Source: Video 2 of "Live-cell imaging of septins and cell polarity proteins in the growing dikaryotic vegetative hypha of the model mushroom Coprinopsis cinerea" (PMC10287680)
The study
The authors tag septins (GTP-binding proteins that assemble into filaments) and related proteins with fluorescent tags and film them in living hyphae of a mushroom. The hyphae are dikaryotic (two nuclei per cell). They grow at the tip and, in general, divide with septa and clamp cells, small side outgrowths linked to nuclear division.

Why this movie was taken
It is one of a set in which two different septins are tagged in different colours in the same hypha. The strain carries EGFP-CcCdc10 and mCherry-CcCdc12; the untagged native proteins are also present. No drug treatment is described. Spinning-disk microscopy of the apical cell. Four stacked panels, top to bottom: bright field (BF), EGFP-CcCdc10 (green), mCherry-CcCdc12 (red) and merge. A yellow arrowhead appears at the same image position in each panel; its meaning is not stated. No clock is printed, and the frame interval and the length of the white scale bar are not given.

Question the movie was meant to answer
Where are the two septins in the growing apical cell, does their location change over time, and do they share the same places?

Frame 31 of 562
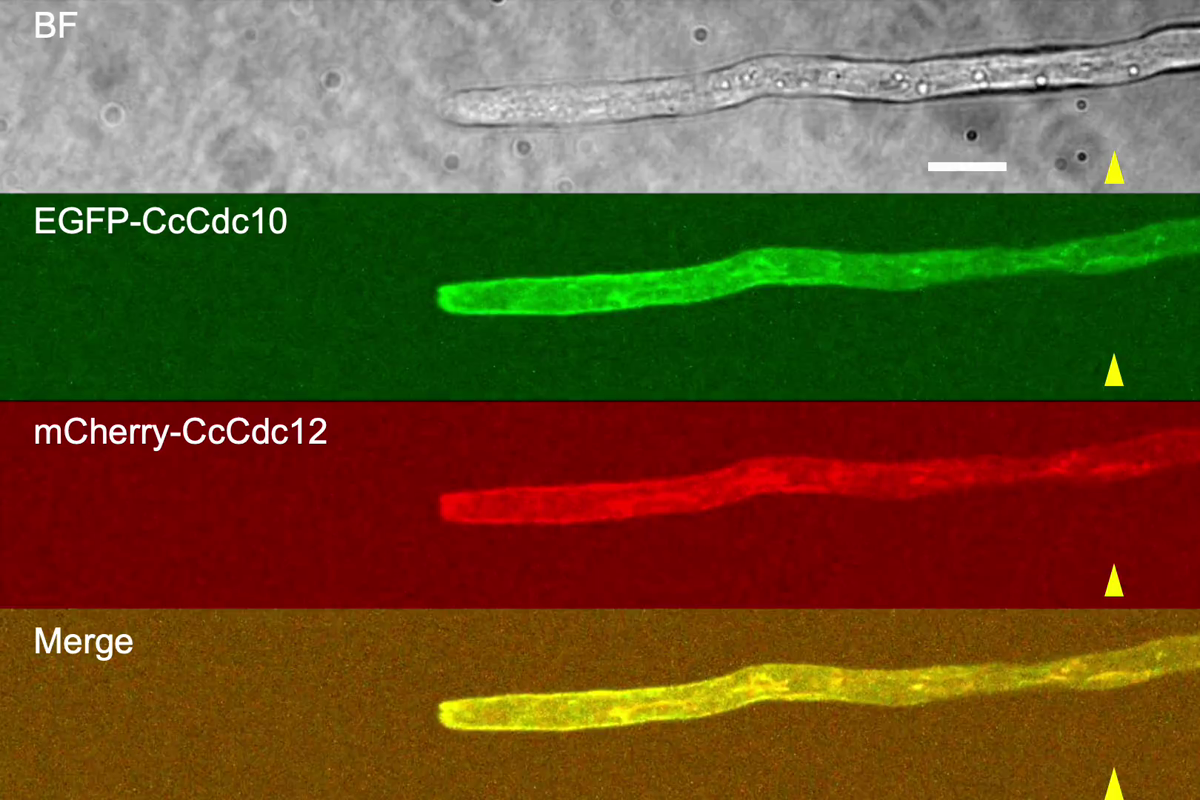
This is the apical cell of a dikaryotic *Coprinopsis* hypha, a walled tube that lengthens only at its tip. In filamentous fungi generally, vesicles carry wall material and membrane along the cytoskeleton to the apex, while turgor pushes the softer new wall outward. Septins such as Cdc10 and Cdc12 co-assemble into rods that join into filaments on the inner face of the plasma membrane, where they can scaffold polarity proteins and mark septum sites. Tagging both lets the movie test whether they stay together as the cell grows, and possibly divides; the native proteins also present are unlabelled, so the signal reports only part of the septin pool.

At this point the cell looks polarised, with fine-grained cytoplasm at the front and round refractile bodies, probably vacuoles or lipid droplets, further back. EGFP-CcCdc10 and mCherry-CcCdc12 both line the cortex and the tip, and both form elongated streaks behind the tip, probably filaments or bundles. The broad overlap fits shared assemblies, although at this resolution it cannot prove that the two bind each other. A diffuse haze inside may be unassembled septin or out-of-focus cortex. No septum or clamp cell is evident, and one frame cannot show whether the tip is advancing.

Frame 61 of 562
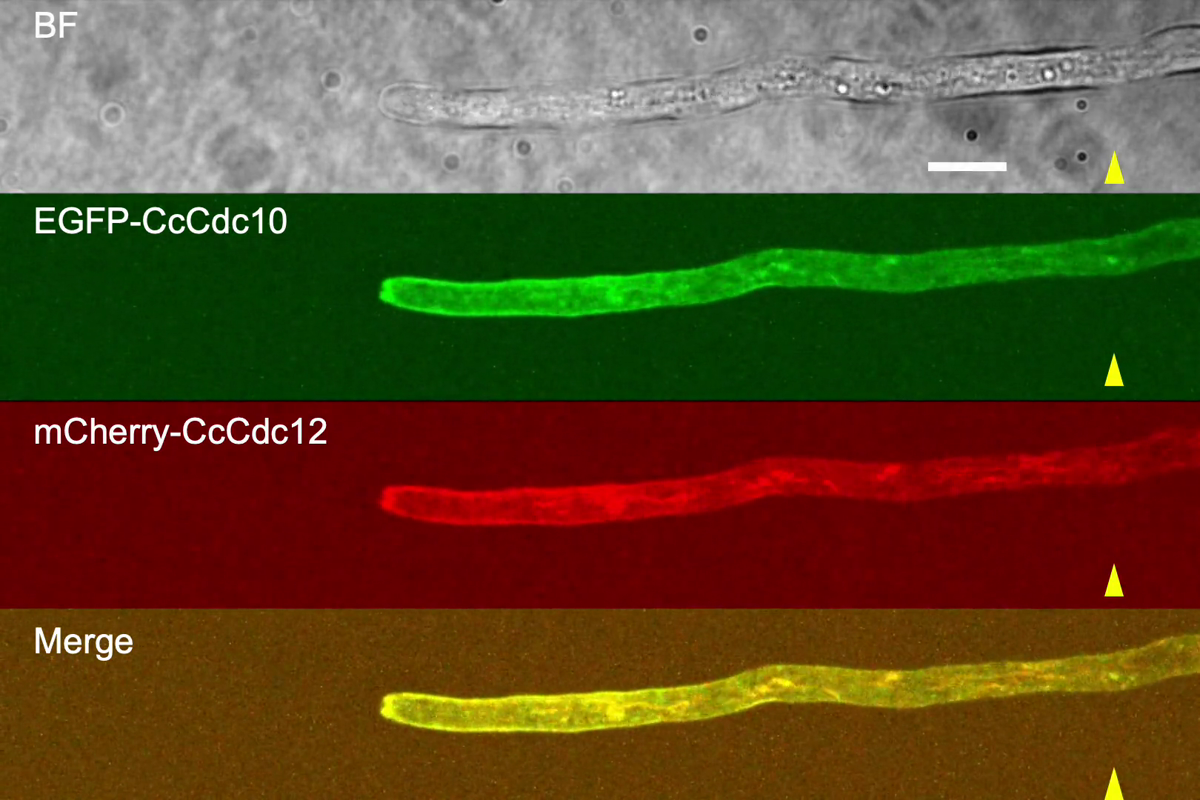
The hypha is growing by tip extension: the apex advances by about three-quarters of a scale-bar length at a nearly steady pace, while the bend behind it stays in place. The older wall therefore appears stationary and new surface is added at the front, as expected if vesicle delivery and turgor are sustained. Refractile organelles now lie further forward, so the cytoplasm probably moves up with the tip.

EGFP-CcCdc10 and mCherry-CcCdc12 both stay at the advancing apex and line the newly formed flanks. Septins must therefore be continually relocated or recruited there, although the movie cannot distinguish forward transport from local assembly out of a cytosolic pool. The streaks behind the tip change pattern within a few frames, and a shared bright patch now sits subapically. These bundles are probably mobile or remodelling, though some could simply be shifting focus. Both septins change largely together, supporting shared assemblies. No septum or clamp has appeared.

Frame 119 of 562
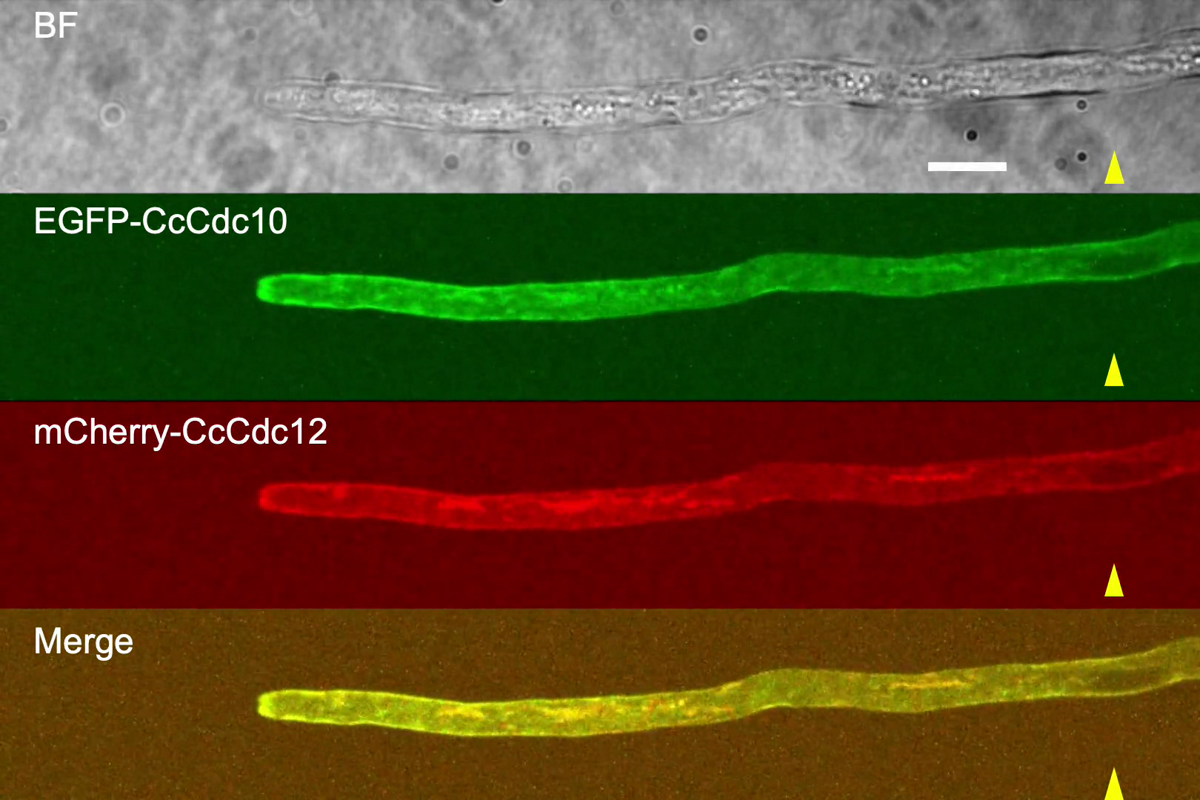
The hypha keeps extending at nearly the same rate, adding about one and a half scale-bar lengths in steady steps while the older bend stays put, so supply to the apex has probably kept pace. Both septins remain on the advancing tip and new flanks. EGFP-CcCdc10 is relatively stronger at the apex, whereas mCherry-CcCdc12 shows the internal streaks more clearly. That could reflect different shares of cortical and bundled septin, but tag brightness or native subunits could also explain it.

The earlier subapical patch does not persist. Elongated streaks, many along the hyphal axis, replace one another between frames, which favours mobile or remodelling bundles over a fixed scaffold.

A smooth, spindle-shaped body that excludes both septins moves up from the older hypha and stops beside the arrowhead, while the cortex around it stays outlined. At roughly 11 by 3 µm, with a sharp edge and an arrival followed by a halt, it is most likely one of the two nuclei. In a histone-labelled dikaryon filmed in the same study, nuclei about 9 µm long gather at the place where a clamp then forms. A vacuole remains possible because nothing here labels DNA. No septum or clamp is evident.

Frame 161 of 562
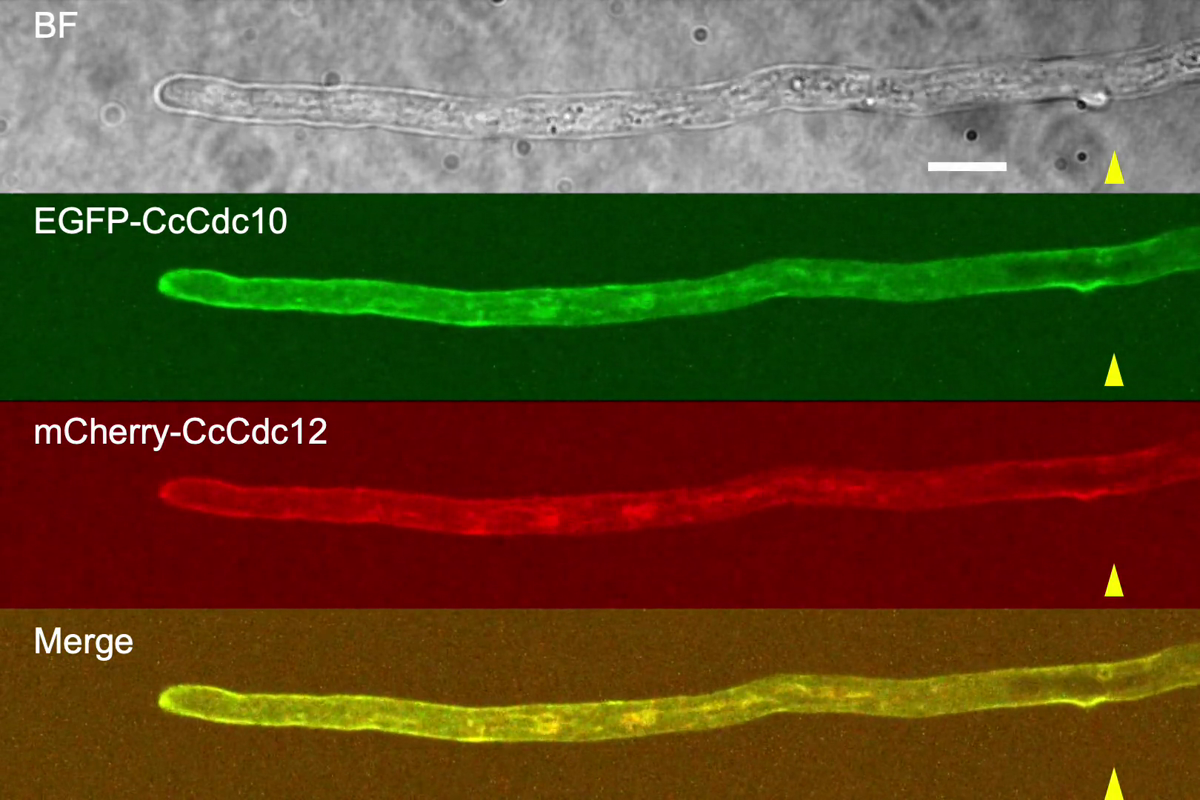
The hypha has begun a second site of polarised growth: a small lateral bulge pushes out of the flank next to the septin-free body and becomes progressively clearer. EGFP-CcCdc10 and mCherry-CcCdc12 both brighten in a band along the cortex at its base, which bows outward with it, so the two septins mark the new site together. The movie's own caption gives the arrowhead as the place where the clamp cell emerges, so this is an early clamp cell, although no septum or hook is yet visible. Septins might help define the outgrowth's base or stabilise its curved membrane, but the movie does not test this.

Meanwhile a second septin-free body appears tip-ward of the bulge, so that the two lie end to end around the clamp site. A pair is what a dikaryon preparing to divide should show, and it strengthens the nuclear reading.

The apex advances about another one and a quarter scale-bar lengths, so the new outgrowth has not visibly stopped main-tip growth. Behind the tip, shared axial streaks keep rearranging and finally give way to a few compact patches, which may be transient.

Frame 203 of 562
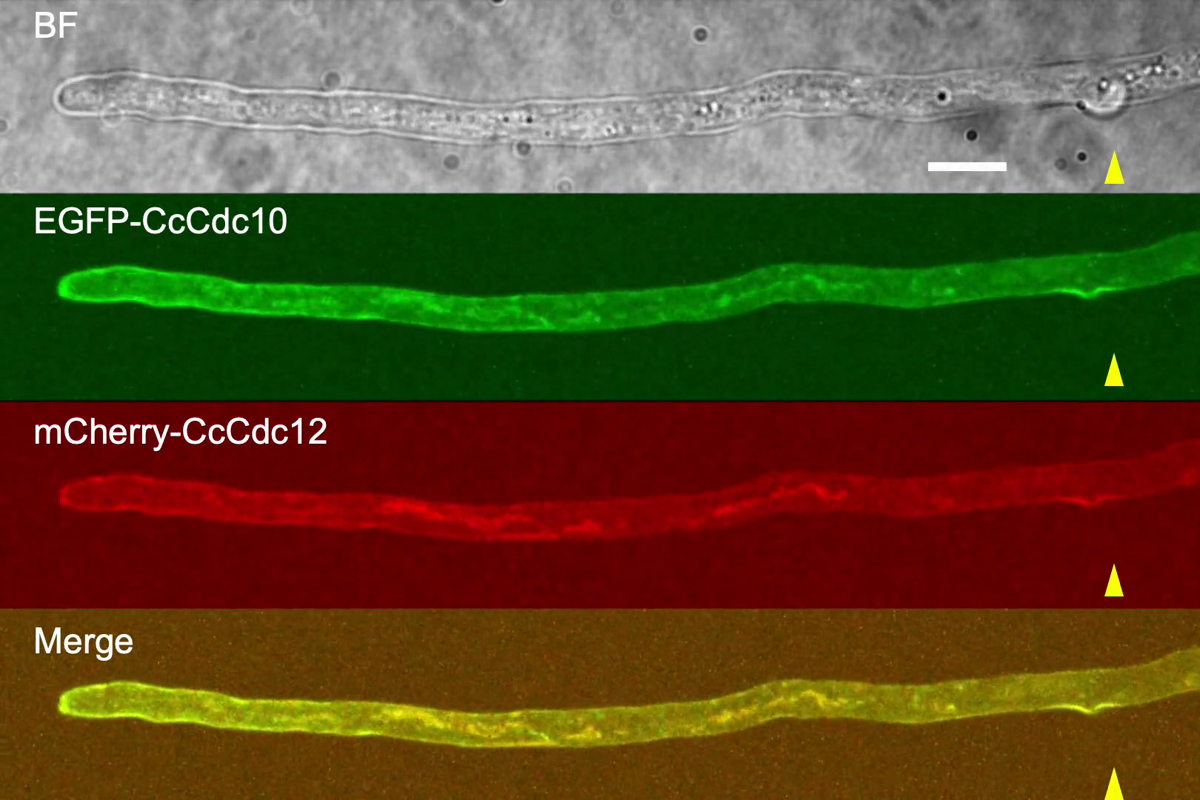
The dikaryon probably enters conjugate mitosis. The two septin-free bodies draw together at the clamp site until they form one sharply bounded zone about 12 µm long. Then, close to frame 198, septins flood the whole zone: both signals rise severalfold inside it within about a minute while nearby cytoplasm barely changes. A vacuole would have to move or collapse to do this, whereas two nuclear envelopes becoming leaky together would admit septins at once. In the yeast-form basidiomycete Cryptococcus the envelope ruptures during mitosis (PMC6392335), and in the study's histone-labelled dikaryon a nuclear marker disperses as the paired chromatin condenses. No DNA label confirms it here.

The clamp keeps expanding from a small point into a refractile bulb whose free side extends and curls away from the tip, as a clamp hook should. EGFP-CcCdc10 and mCherry-CcCdc12 stay concentrated in a pointed cortical band at its base, and neither visibly lines the whole bulb, although its outer part may be out of focus. No septum is visible.

The main apex advances by about 1.3 scale-bar lengths, so the hypha supports two growth sites at once. The compact septin patches proved short-lived: long, wavy bundles replace them, shared by both septins but clearest with mCherry-CcCdc12.

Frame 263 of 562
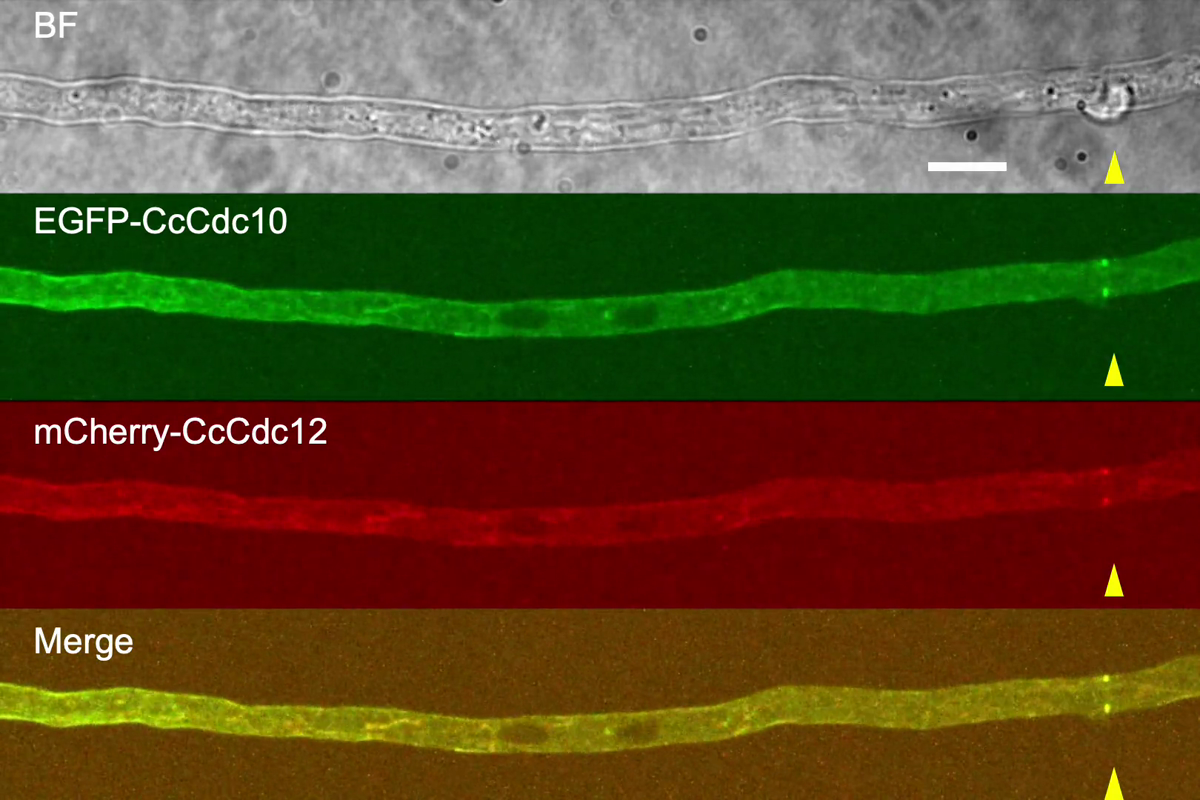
The hypha is setting up the septum that will close off its apical cell, just after the probable mitosis. Two opposed septin spots appear on facing flanks beside the bulb at about frame 217, roughly four minutes after the septin-free zone filled, while the basal band is still fading. EGFP-CcCdc10 and mCherry-CcCdc12 share both, as expected from a cortical ring seen edge-on, about 4.5 µm across. Only afterwards do numerous puncta crowd the space between them and the clamp base; they disperse by about frame 250 and leave the two spots, which begin to move inward. The puncta may be band fragments, or partly a ring at the clamp itself, which overlaps the hypha here. No completed cross-wall or hook fusion is evident.

From about frame 225 two small septin-free bodies, about 4-5 µm long, race tip-ward. The leader first covers about 12 µm per minute, some eight times the tip's rate, then slows to about 4. The pair first spreads and then the rear one closes on the leader. Small size, rapid departure and gradual enlargement fit daughter nuclei after mitosis; fast telophase movement with nuclear swelling is known in Schizophyllum (PMC8950801). Their two sisters are not seen.

The apex kept advancing until it left the field at about frame 229, so later tip growth cannot be followed.

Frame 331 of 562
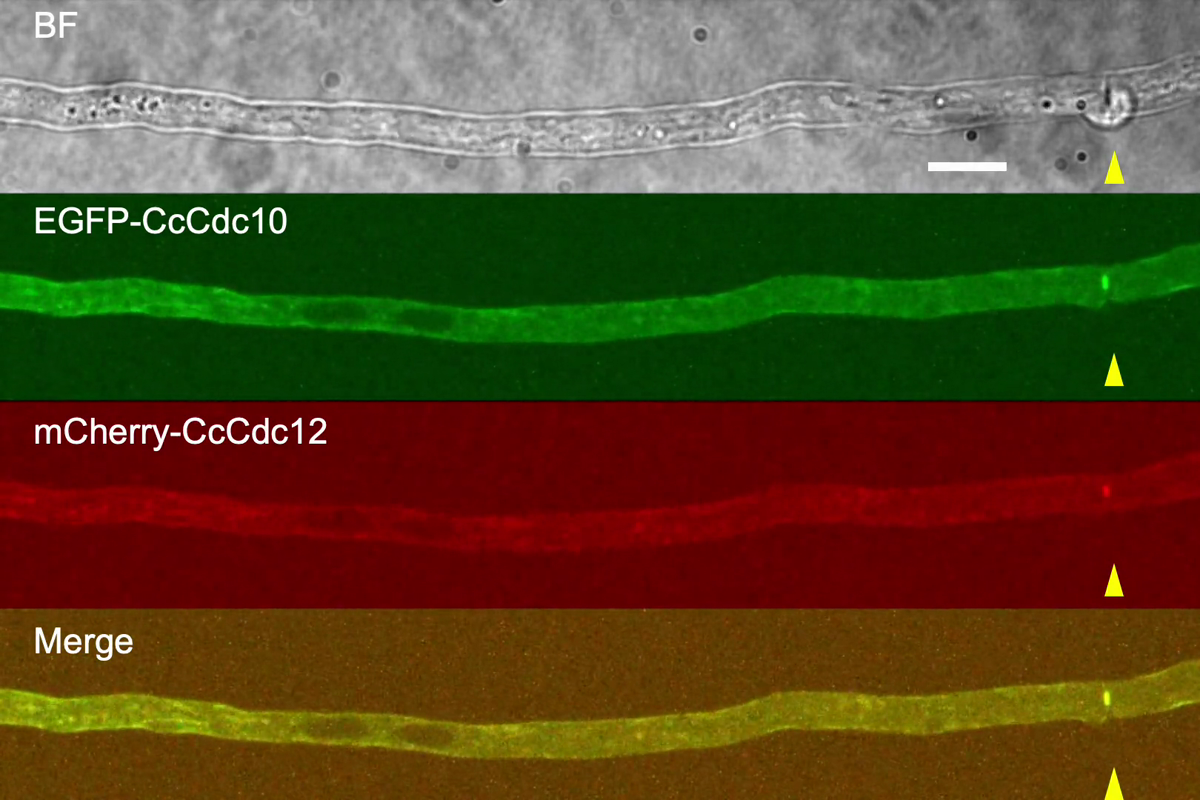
The hypha is now closing its septum. The two opposed septin spots move steadily inward and merge into one short, bright bar near the middle of the hypha, as expected if a cortical ring seen edge-on shrinks toward the centre. Counting from the first inward movement, the gap takes roughly a quarter of an hour to close. EGFP-CcCdc10 and mCherry-CcCdc12 do this together. In bright field a thin dark line beside the bulb, present early in the interval, straightens and sharpens at the same place and is most likely new cross-wall. In other fungi, an actomyosin ring and inward wall synthesis drive closure (PMC4011870 for Neurospora); here septins probably ride the leading membrane edge, though the movie does not show whether they help pull or guide it. Closure looks incomplete. A faint EGFP-CcCdc10 spot appears beside the clamp base late in the interval, which could belong to the clamp's own septum, but no second cross-wall or hook fusion is evident.

The two probable nuclei continue tip-ward by about 2.4 scale-bar lengths, at roughly the tip's earlier growth rate. They draw somewhat closer at first, then hold their spacing, and lengthen from about 6 to 8-9 µm. Nuclear growth after mitosis and motor-driven positioning behind the unseen apex would explain this. Septin streaks fade, mCherry-CcCdc12's especially, but bleaching could contribute.

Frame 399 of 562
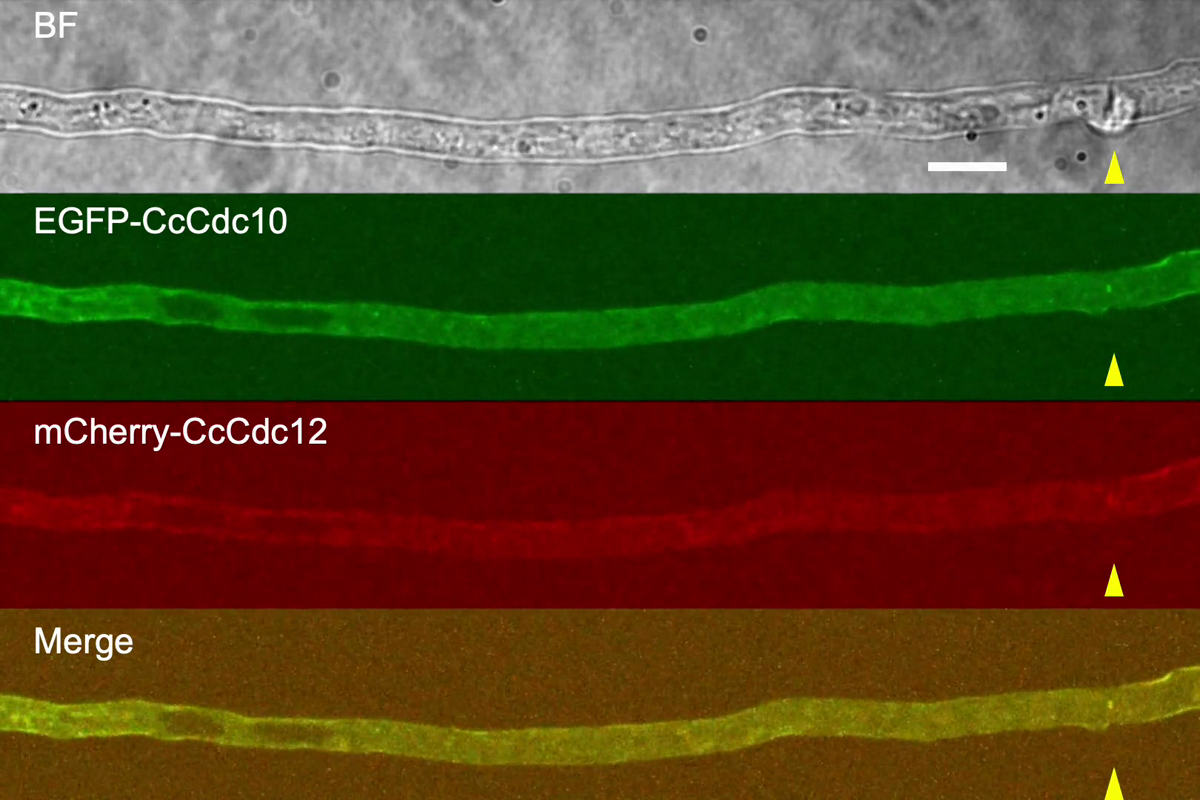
The hypha is finishing its cross-wall and dismantling the septin structure that marked it. The bright septin bar shrinks to a dot and fades to a faint central speck, mCherry-CcCdc12 dropping steeply near frame 350 and EGFP-CcCdc10 more gradually. The surrounding cytoplasm keeps much of its signal, so bleaching alone cannot explain this local loss. Septins probably leave as the membrane closes, returning subunits to the cytosol for reuse, although degradation is possible. The dark line beside the bulb remains in bright field, consistent with cross-wall material outlasting the septins. A central pore, common in mushroom septa, could remain but is unresolved, so full separation is unproven. A weak EGFP-CcCdc10 spot stays beside the clamp base; a second clamp septum and hook fusion are still not evident.

Behind the septum, the flank opposite the clamp gradually gains cortical septin. EGFP-CcCdc10 rises there by roughly half, and mCherry-CcCdc12 also rises, while the facing flank does not; the outline only begins to bulge at the very end. Septins therefore accumulate before any outgrowth is clear, perhaps marking a new site of polarity.

The paired probable nuclei continue steadily tip-ward by about 1.8 scale-bar lengths, somewhat slower than before but with nearly constant spacing. Their coordinated movement favours regulated positioning of the dikaryotic pair behind the unseen tip, probably by microtubule motors. Both septins remain excluded from them.

